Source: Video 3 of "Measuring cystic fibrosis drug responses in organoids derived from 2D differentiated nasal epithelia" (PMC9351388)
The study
The authors grow human nasal epithelial cells from nasal brushings, differentiate them as flat air–liquid interface (ALI) cultures, detach the epithelium with collagenase, break it into fragments and embed these in Matrigel to form 3D nasal-airway organoids. The organoids are meant for testing drugs that act on the CFTR channel, using a swelling assay.

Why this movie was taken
It is part of the basic description of the ALI-derived organoids, before the swelling experiments. It is a live recording of an organoid from a person with cystic fibrosis (CFTR mutation not stated for this movie). Single panel, greyscale transmitted-light view, with no fluorescent marker apparent; no drug or stimulus is mentioned. The organoid is a hollow structure, with an epithelial wall around a central lumen; part of another object is visible at the top edge. The file has 500 frames. Frame interval, total duration, scale, age of the organoid and exact culture medium are not given.

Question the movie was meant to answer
What features of the epithelium and of the lumen can be seen in a living ALI-derived organoid, and what, if anything, moves and where?

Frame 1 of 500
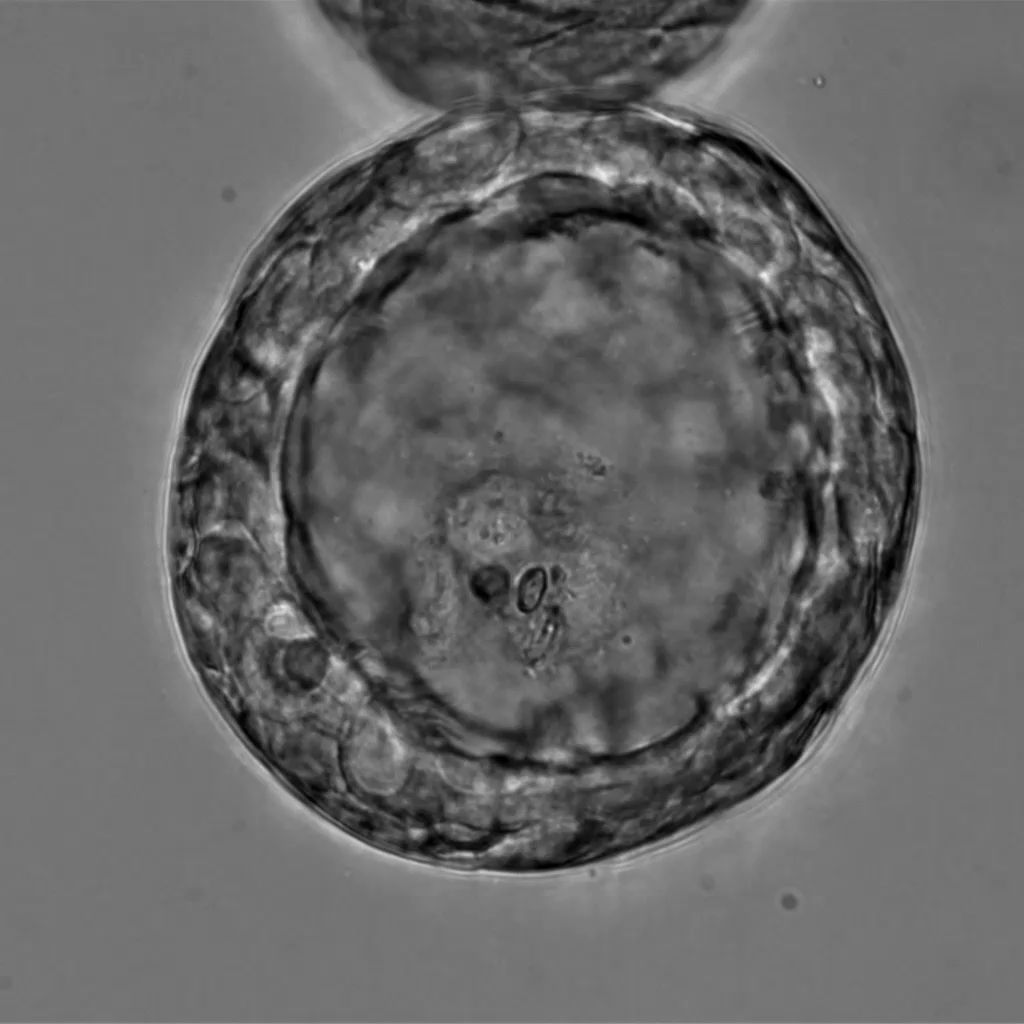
The nasal epithelium has closed into a hollow sphere: a continuous wall of cells surrounds a fluid-filled lumen that spans roughly 70% of the organoid's diameter. The smooth outer edge is presumably the basal side, facing Matrigel, so the apical membranes should face inward. In differentiated airway epithelium, that surface carries motile cilia from multiciliated cells and receives mucus from secretory cells. CFTR there passes chloride and bicarbonate, and water follows; the sodium channel ENaC absorbs in the opposite direction. Faulty CFTR weakens secretion and leaves mucus dense and poorly cleared. This lumen is nonetheless wide open, so residual CFTR, other chloride channels or the way the fragment closed may have sustained it; one untreated organoid cannot tell us which.

The wall is several overlapping cell outlines thick in places, with rounded, vacuole-like bodies on one flank that could be secretory cells or swollen, dying ones. Fine streaks at parts of the luminal border may be cilia, but a still frame cannot show beating. Within the lumen, a loose granular cluster holds rounded and oval bodies, probably shed cells and debris held in mucus, which have no exit from a closed cavity. The recording will test whether cilia beat and whether they move this material.

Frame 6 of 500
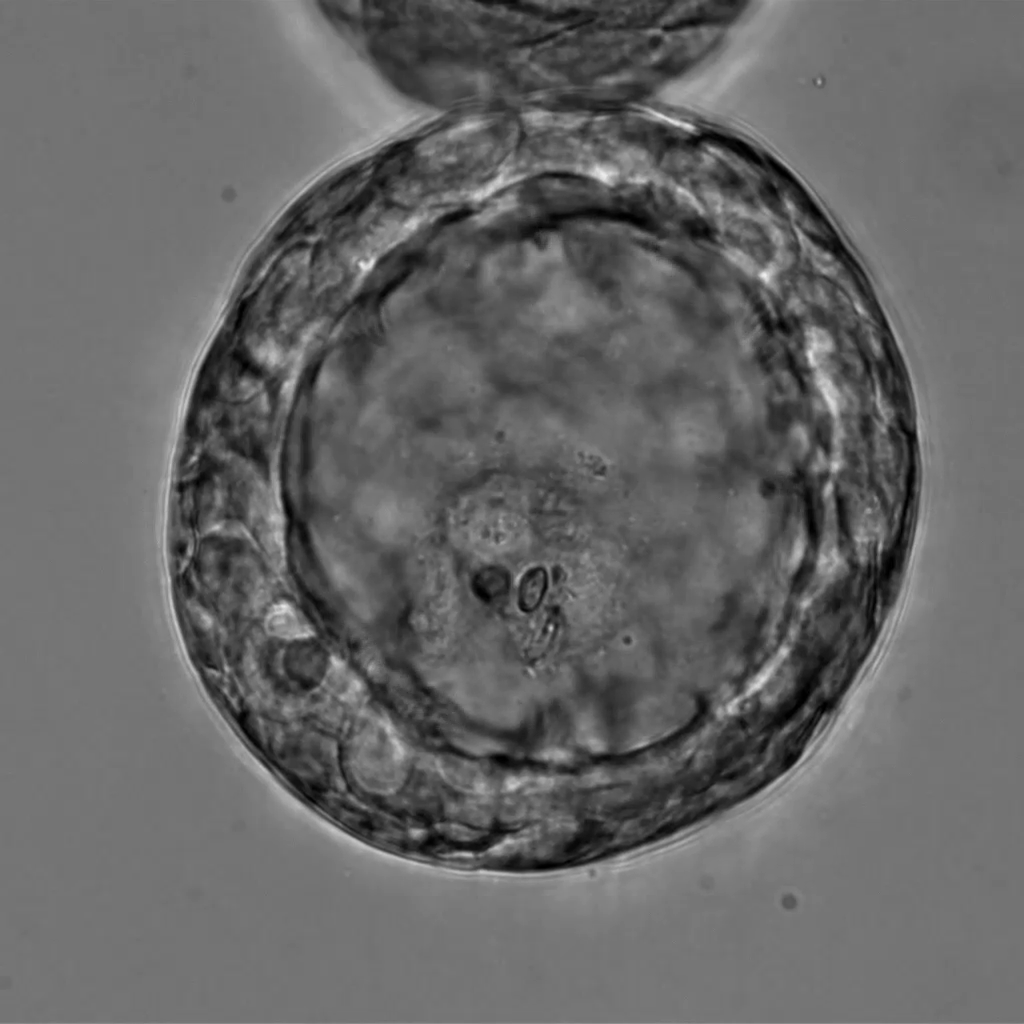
Cilia on the inner face of the epithelium are very probably beating: hair-like structures along the luminal border change shape within a few frames, while the cell bodies behind them hold still. The fine streaks on one flank shift and lose contrast, a curved tuft becomes distinct on the opposite flank, and a small hooked projection stands out at the border nearest the neighbouring object. This supports the earlier reading that the apical surface faces the lumen. In multiciliated cells, dynein motors slide the axoneme's microtubules past one another to bend each cilium. Without a frame interval, neither beat frequency nor coordination can be judged.

The granular cluster and its rounded bodies barely shift, keeping their arrangement. Mucus may be holding them together, or they may lie too far from the active cilia; six frames may also be too few to reveal slow transport. Lumen size and wall thickness are unchanged, so no swelling is detectable.

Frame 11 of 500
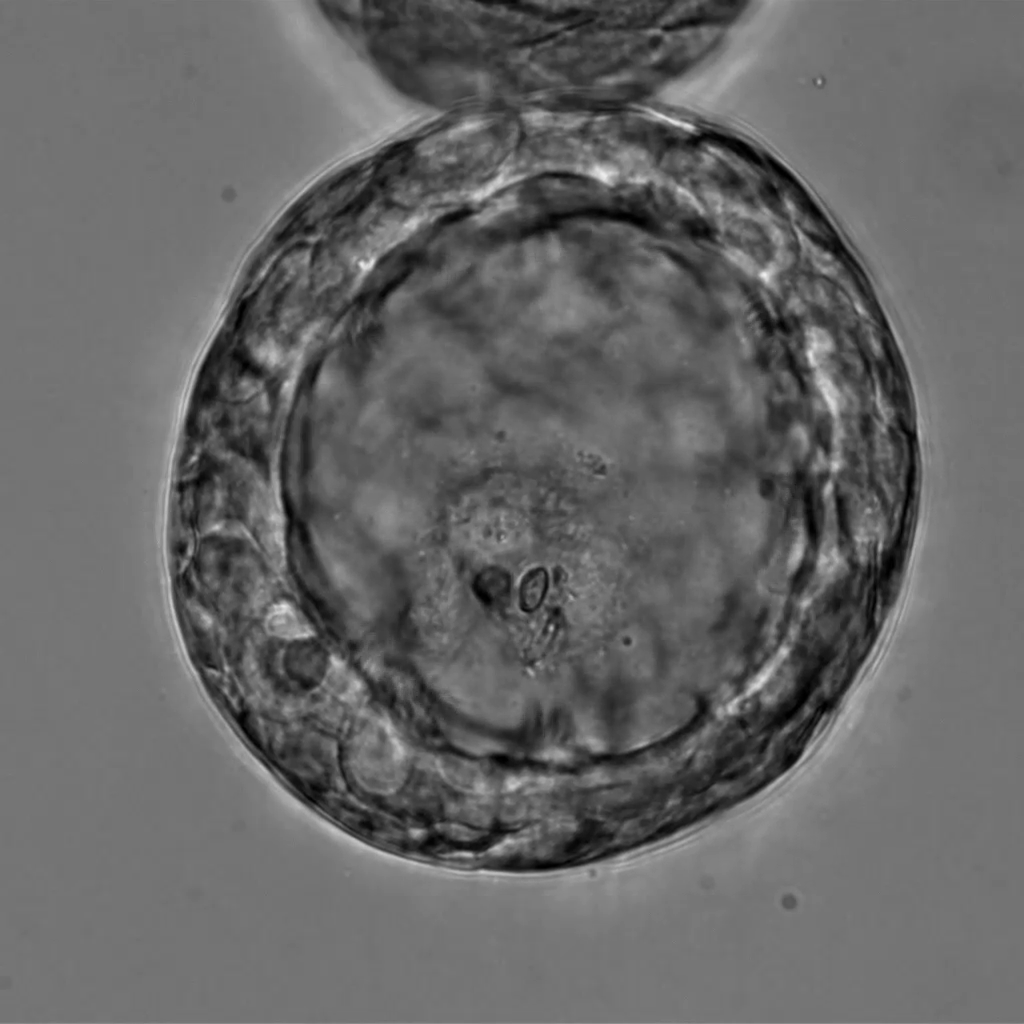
Multiciliated cells are active at several separate sites around the lumen, and the wall that carries them stays still. The curved tuft on one upper flank has become short, fine streaks. On the opposite flank the streaks sharpen into a parallel brush, and a blurred patch at the pole away from the neighbouring organoid resolves into a tuft of upright strands. The hooked projection near the contact has faded, which fits a cilium or ciliary tuft caught in one phase of its stroke better than a fixed cell protrusion. No patch has yet come back to an earlier shape, so these are parts of a stroke; repetition is still to be shown.

Mottled shading across the lumen also shifts, probably from out-of-focus cilia on the wall above or below this plane. The shed bodies lean slightly and smoothly the same way along one axis instead of jittering at random, by a few percent of the oval body's length. The fluid or gel around them is probably being pushed by the strokes, while mucus or adhesion may limit how far they go.

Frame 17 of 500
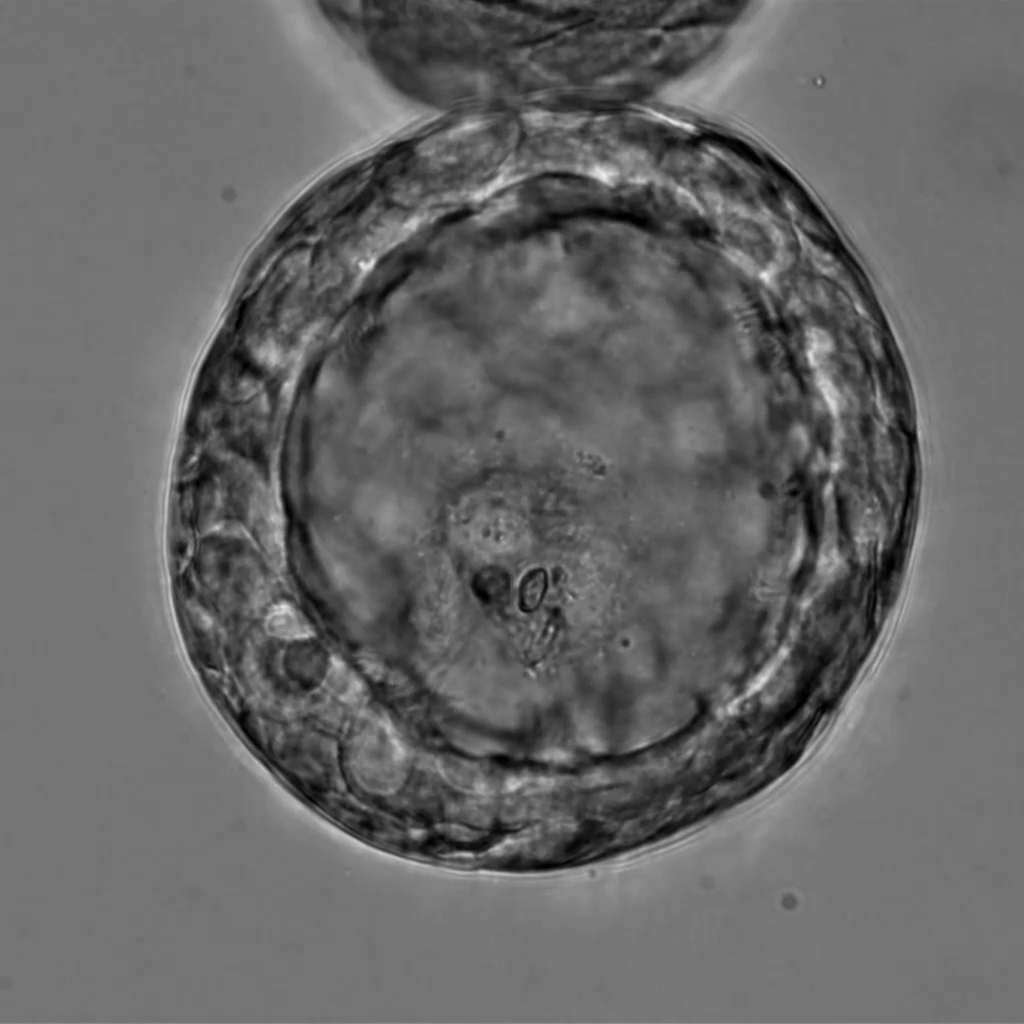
Multiciliated cells continue their strokes at the same places, although no patch has yet returned to the form it had at the start, so a full beat is still not shown. On the flank where a parallel brush was visible, the cilia now appear as finer, separate curved lines. Farther down that wall, a faint loop has become a stack of short streaks, while the tuft at the pole opposite the neighbouring organoid has lost its sharp strands. These partial strokes cannot yet show whether cells are coordinated or whether activity passes along the wall.

A small dark granule begins to emerge at the ciliated border, between the wall and a rounded dark body just inside it. That dark body is rocked along the wall by roughly a tenth of its own width, but it is not carried off. The shed bodies in the centre swing back from their earlier lean and keep their arrangement. Cilia therefore do move what lies in the lumen, very slightly; mucus, adhesion or simply the short time could explain why nothing is transported. The wall and lumen are unchanged.

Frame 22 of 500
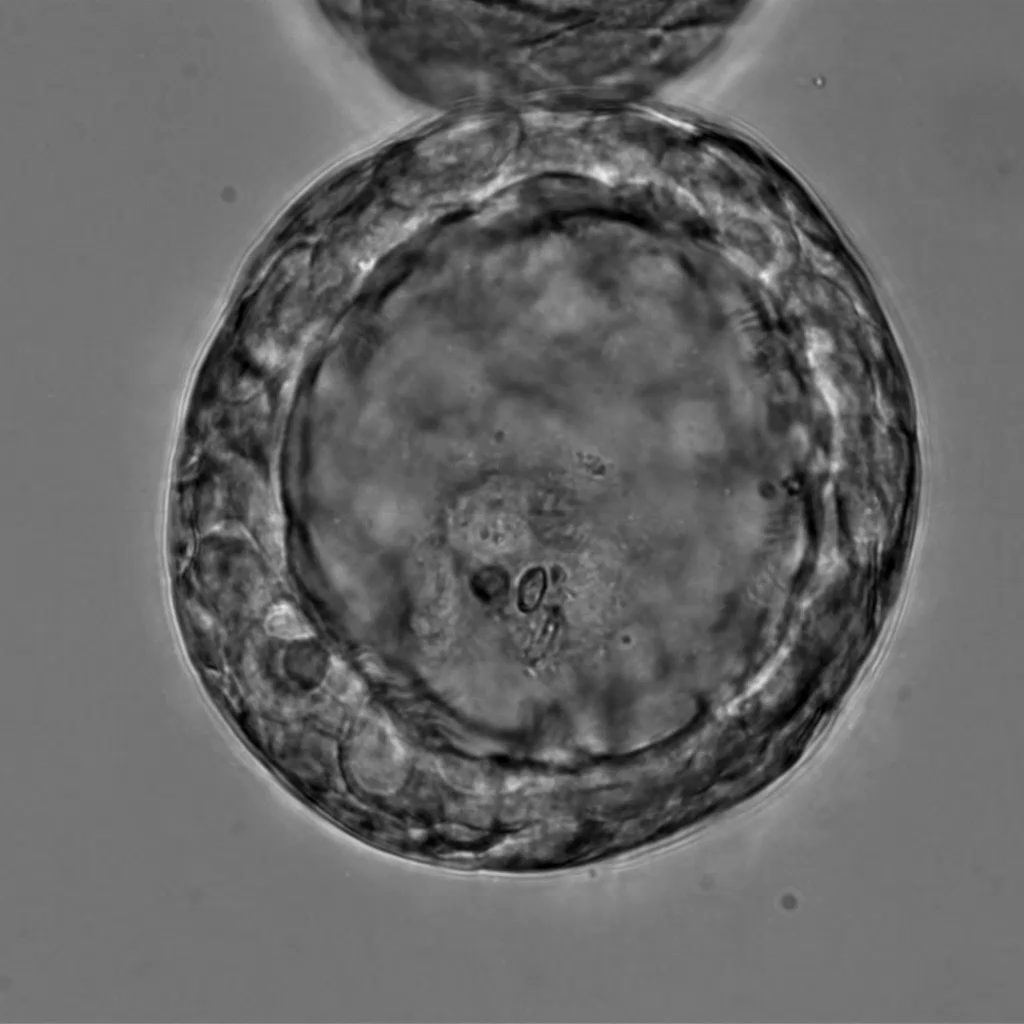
Multiciliated cells at some sites have now completed a whole beat. The brush on the ciliated flank and the oblique cilia on the wall bearing the vacuole-like bodies are close to their frame 1 shapes again, and the tuft at the pole opposite the neighbouring organoid came back by about frame 20. This return is the direct sign of cyclic beating. The curved tuft on the opposite upper flank and the cilia nearest the contact have not yet returned, so either they beat more slowly or their timing is less regular.

Low on the ciliated flank, ring-like outlines replace the stack of short streaks, but they differ from the loop seen at frame 13, so this is a later part of the stroke, not a repeat. Just above it a row of short parallel streaks has appeared, and the border granule is sharp and dark beside the rounded dark body. Cilia probably rock the granule directly and the dark body less, although a difference in focal depth could also contribute. The central shed bodies have swung out and back, and lumen size is unchanged.

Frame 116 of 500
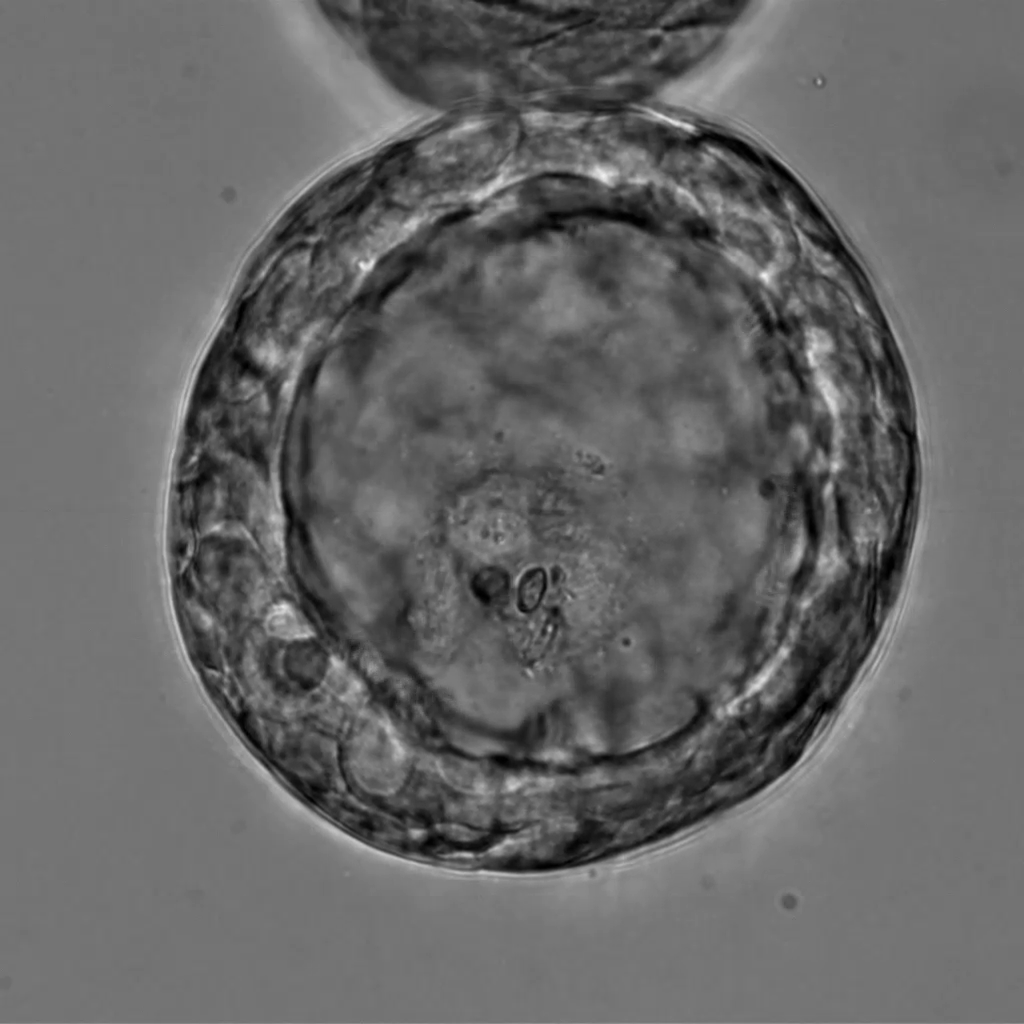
Multiciliated cells have added only about four or five beats since frame 22, at the same sites, and the beating swings the lumen contents to and fro without carrying them anywhere. The looped outlines low on the ciliated flank recur and dissolve again, and the brush above them repeatedly sharpens and fades. The shed bodies sway about once per stroke, by less than a tenth of the oval body's length, and return to their places. Mucus or adhesion may pull them back, or poorly aligned patches may push fluid back and forth without a net current; a few strokes cannot rule out slow drift. Thick mucus would fit cystic fibrosis, but this movie has no healthy comparison.

The border granule is clear at about frames 22, 48, 74 and 100 and disappears in between, so it returns every 26 frames. Cilia are therefore probably rocking it in and out of view, not removing it; it may be stuck to their tips, or be a dense part of the ciliary tuft itself. Wall and lumen dimensions are unchanged, so no net fluid gain or loss is detectable.

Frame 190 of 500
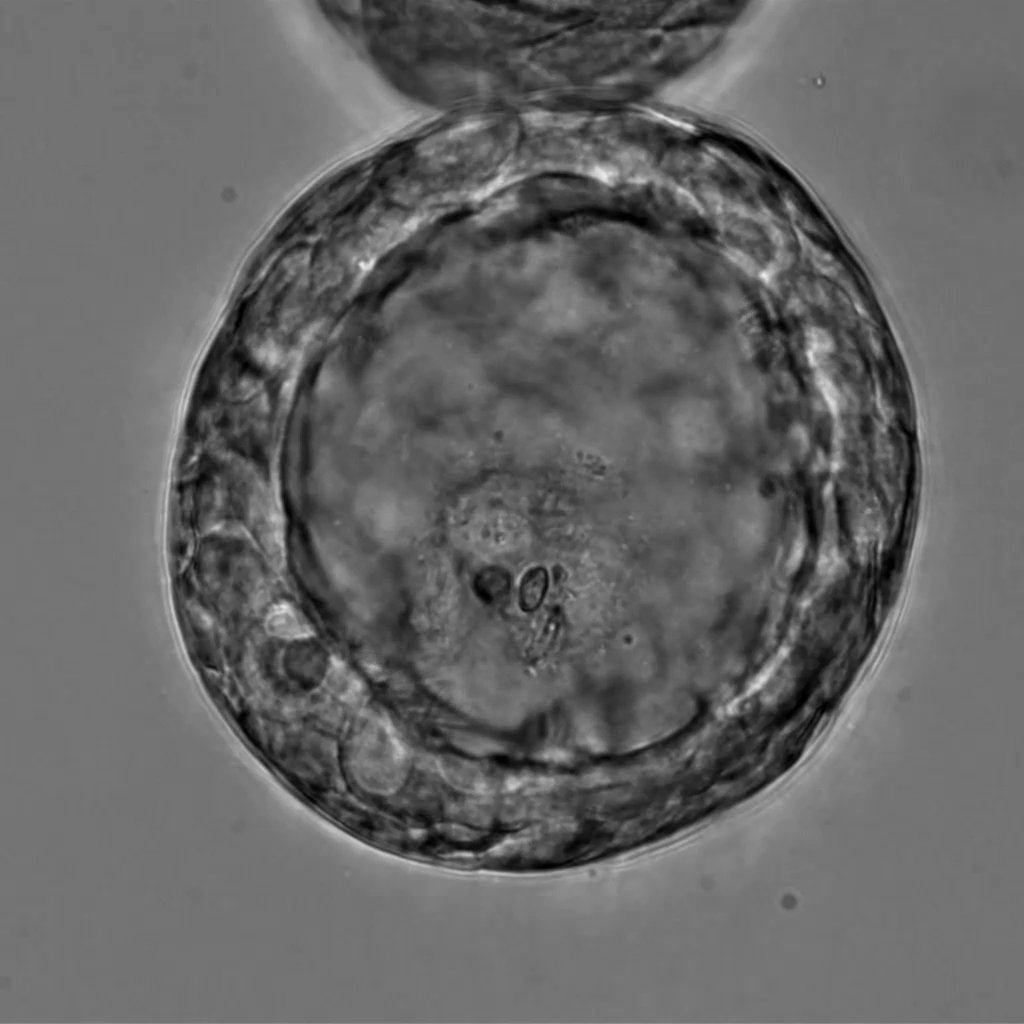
Multiciliated cells still beat at the same sites, and the border granule keeps returning on a regular schedule, clear at about frames 125, 151 and 178. In the last of these runs it emerges near frame 172, stands beside the rounded dark body until 179, crowds inward at 182 and is lost by 185. The steady 26-frame return to one spot fits a granule held by cilia or by mucus at their tips far better than a series of passing particles. Low on the same flank, cilia form loops around frames 172 to 177, and a nearby row shows short parallel streaks at 179. The dark body beside the granule rocks slightly with the same rhythm, so the push reaches it too. Oblique strands also stand out on the wall bearing the vacuole-like bodies, as they have through earlier strokes.

The shed bodies continue to sway and keep their arrangement. The material yields with each push and comes back, as a soft mucus gel would, although no mucus is labelled and back-and-forth fluid motion could look similar. Lumen and wall dimensions are unchanged.

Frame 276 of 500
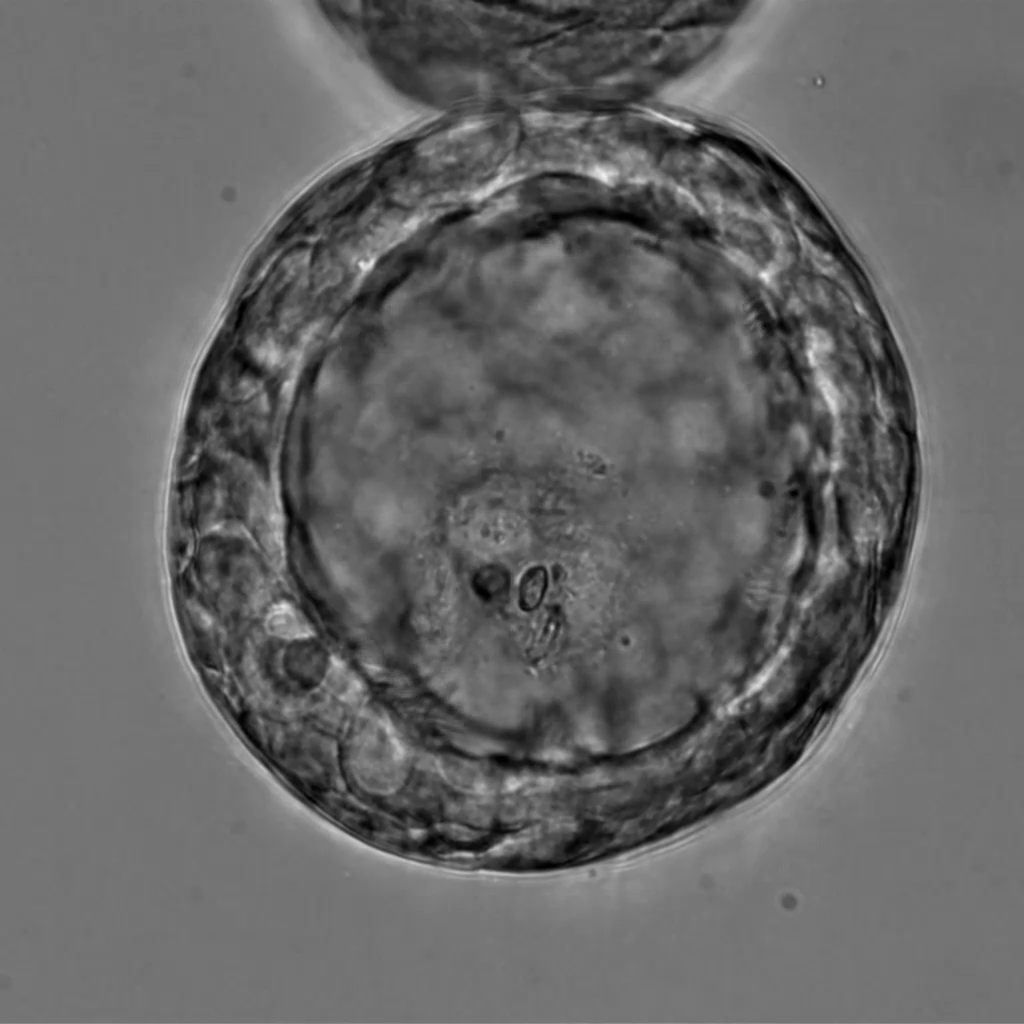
Multiciliated cells keep beating at the same sites, and the border granule behaves like something tethered to them. It is clear near frames 204, 230 and 255; after 255 it is still distinct at 258, crowds against the rounded dark body at 260, is hard to make out at 271 and is emerging again at 276. The 26-frame interval has not changed, so the motors driving this patch are not slowing. The dark body rocks with the same rhythm but only by a fraction of its width.

Lower on that flank, cilia again pass from a looped outline at 271 to short parallel streaks at 276, so this patch keeps its earlier repertoire of shapes, with no sign of stalling.

The shed bodies sway more widely around frames 215 to 260 than at the start, and the small isolated particle beside them swings by about half its own width. All return to their places. Several patches beating at different rates would make such a swing grow and shrink as their pushes add or cancel. A soft restraining gel or reversing flow without net current could each hold the average position. Wall and lumen dimensions are unchanged.

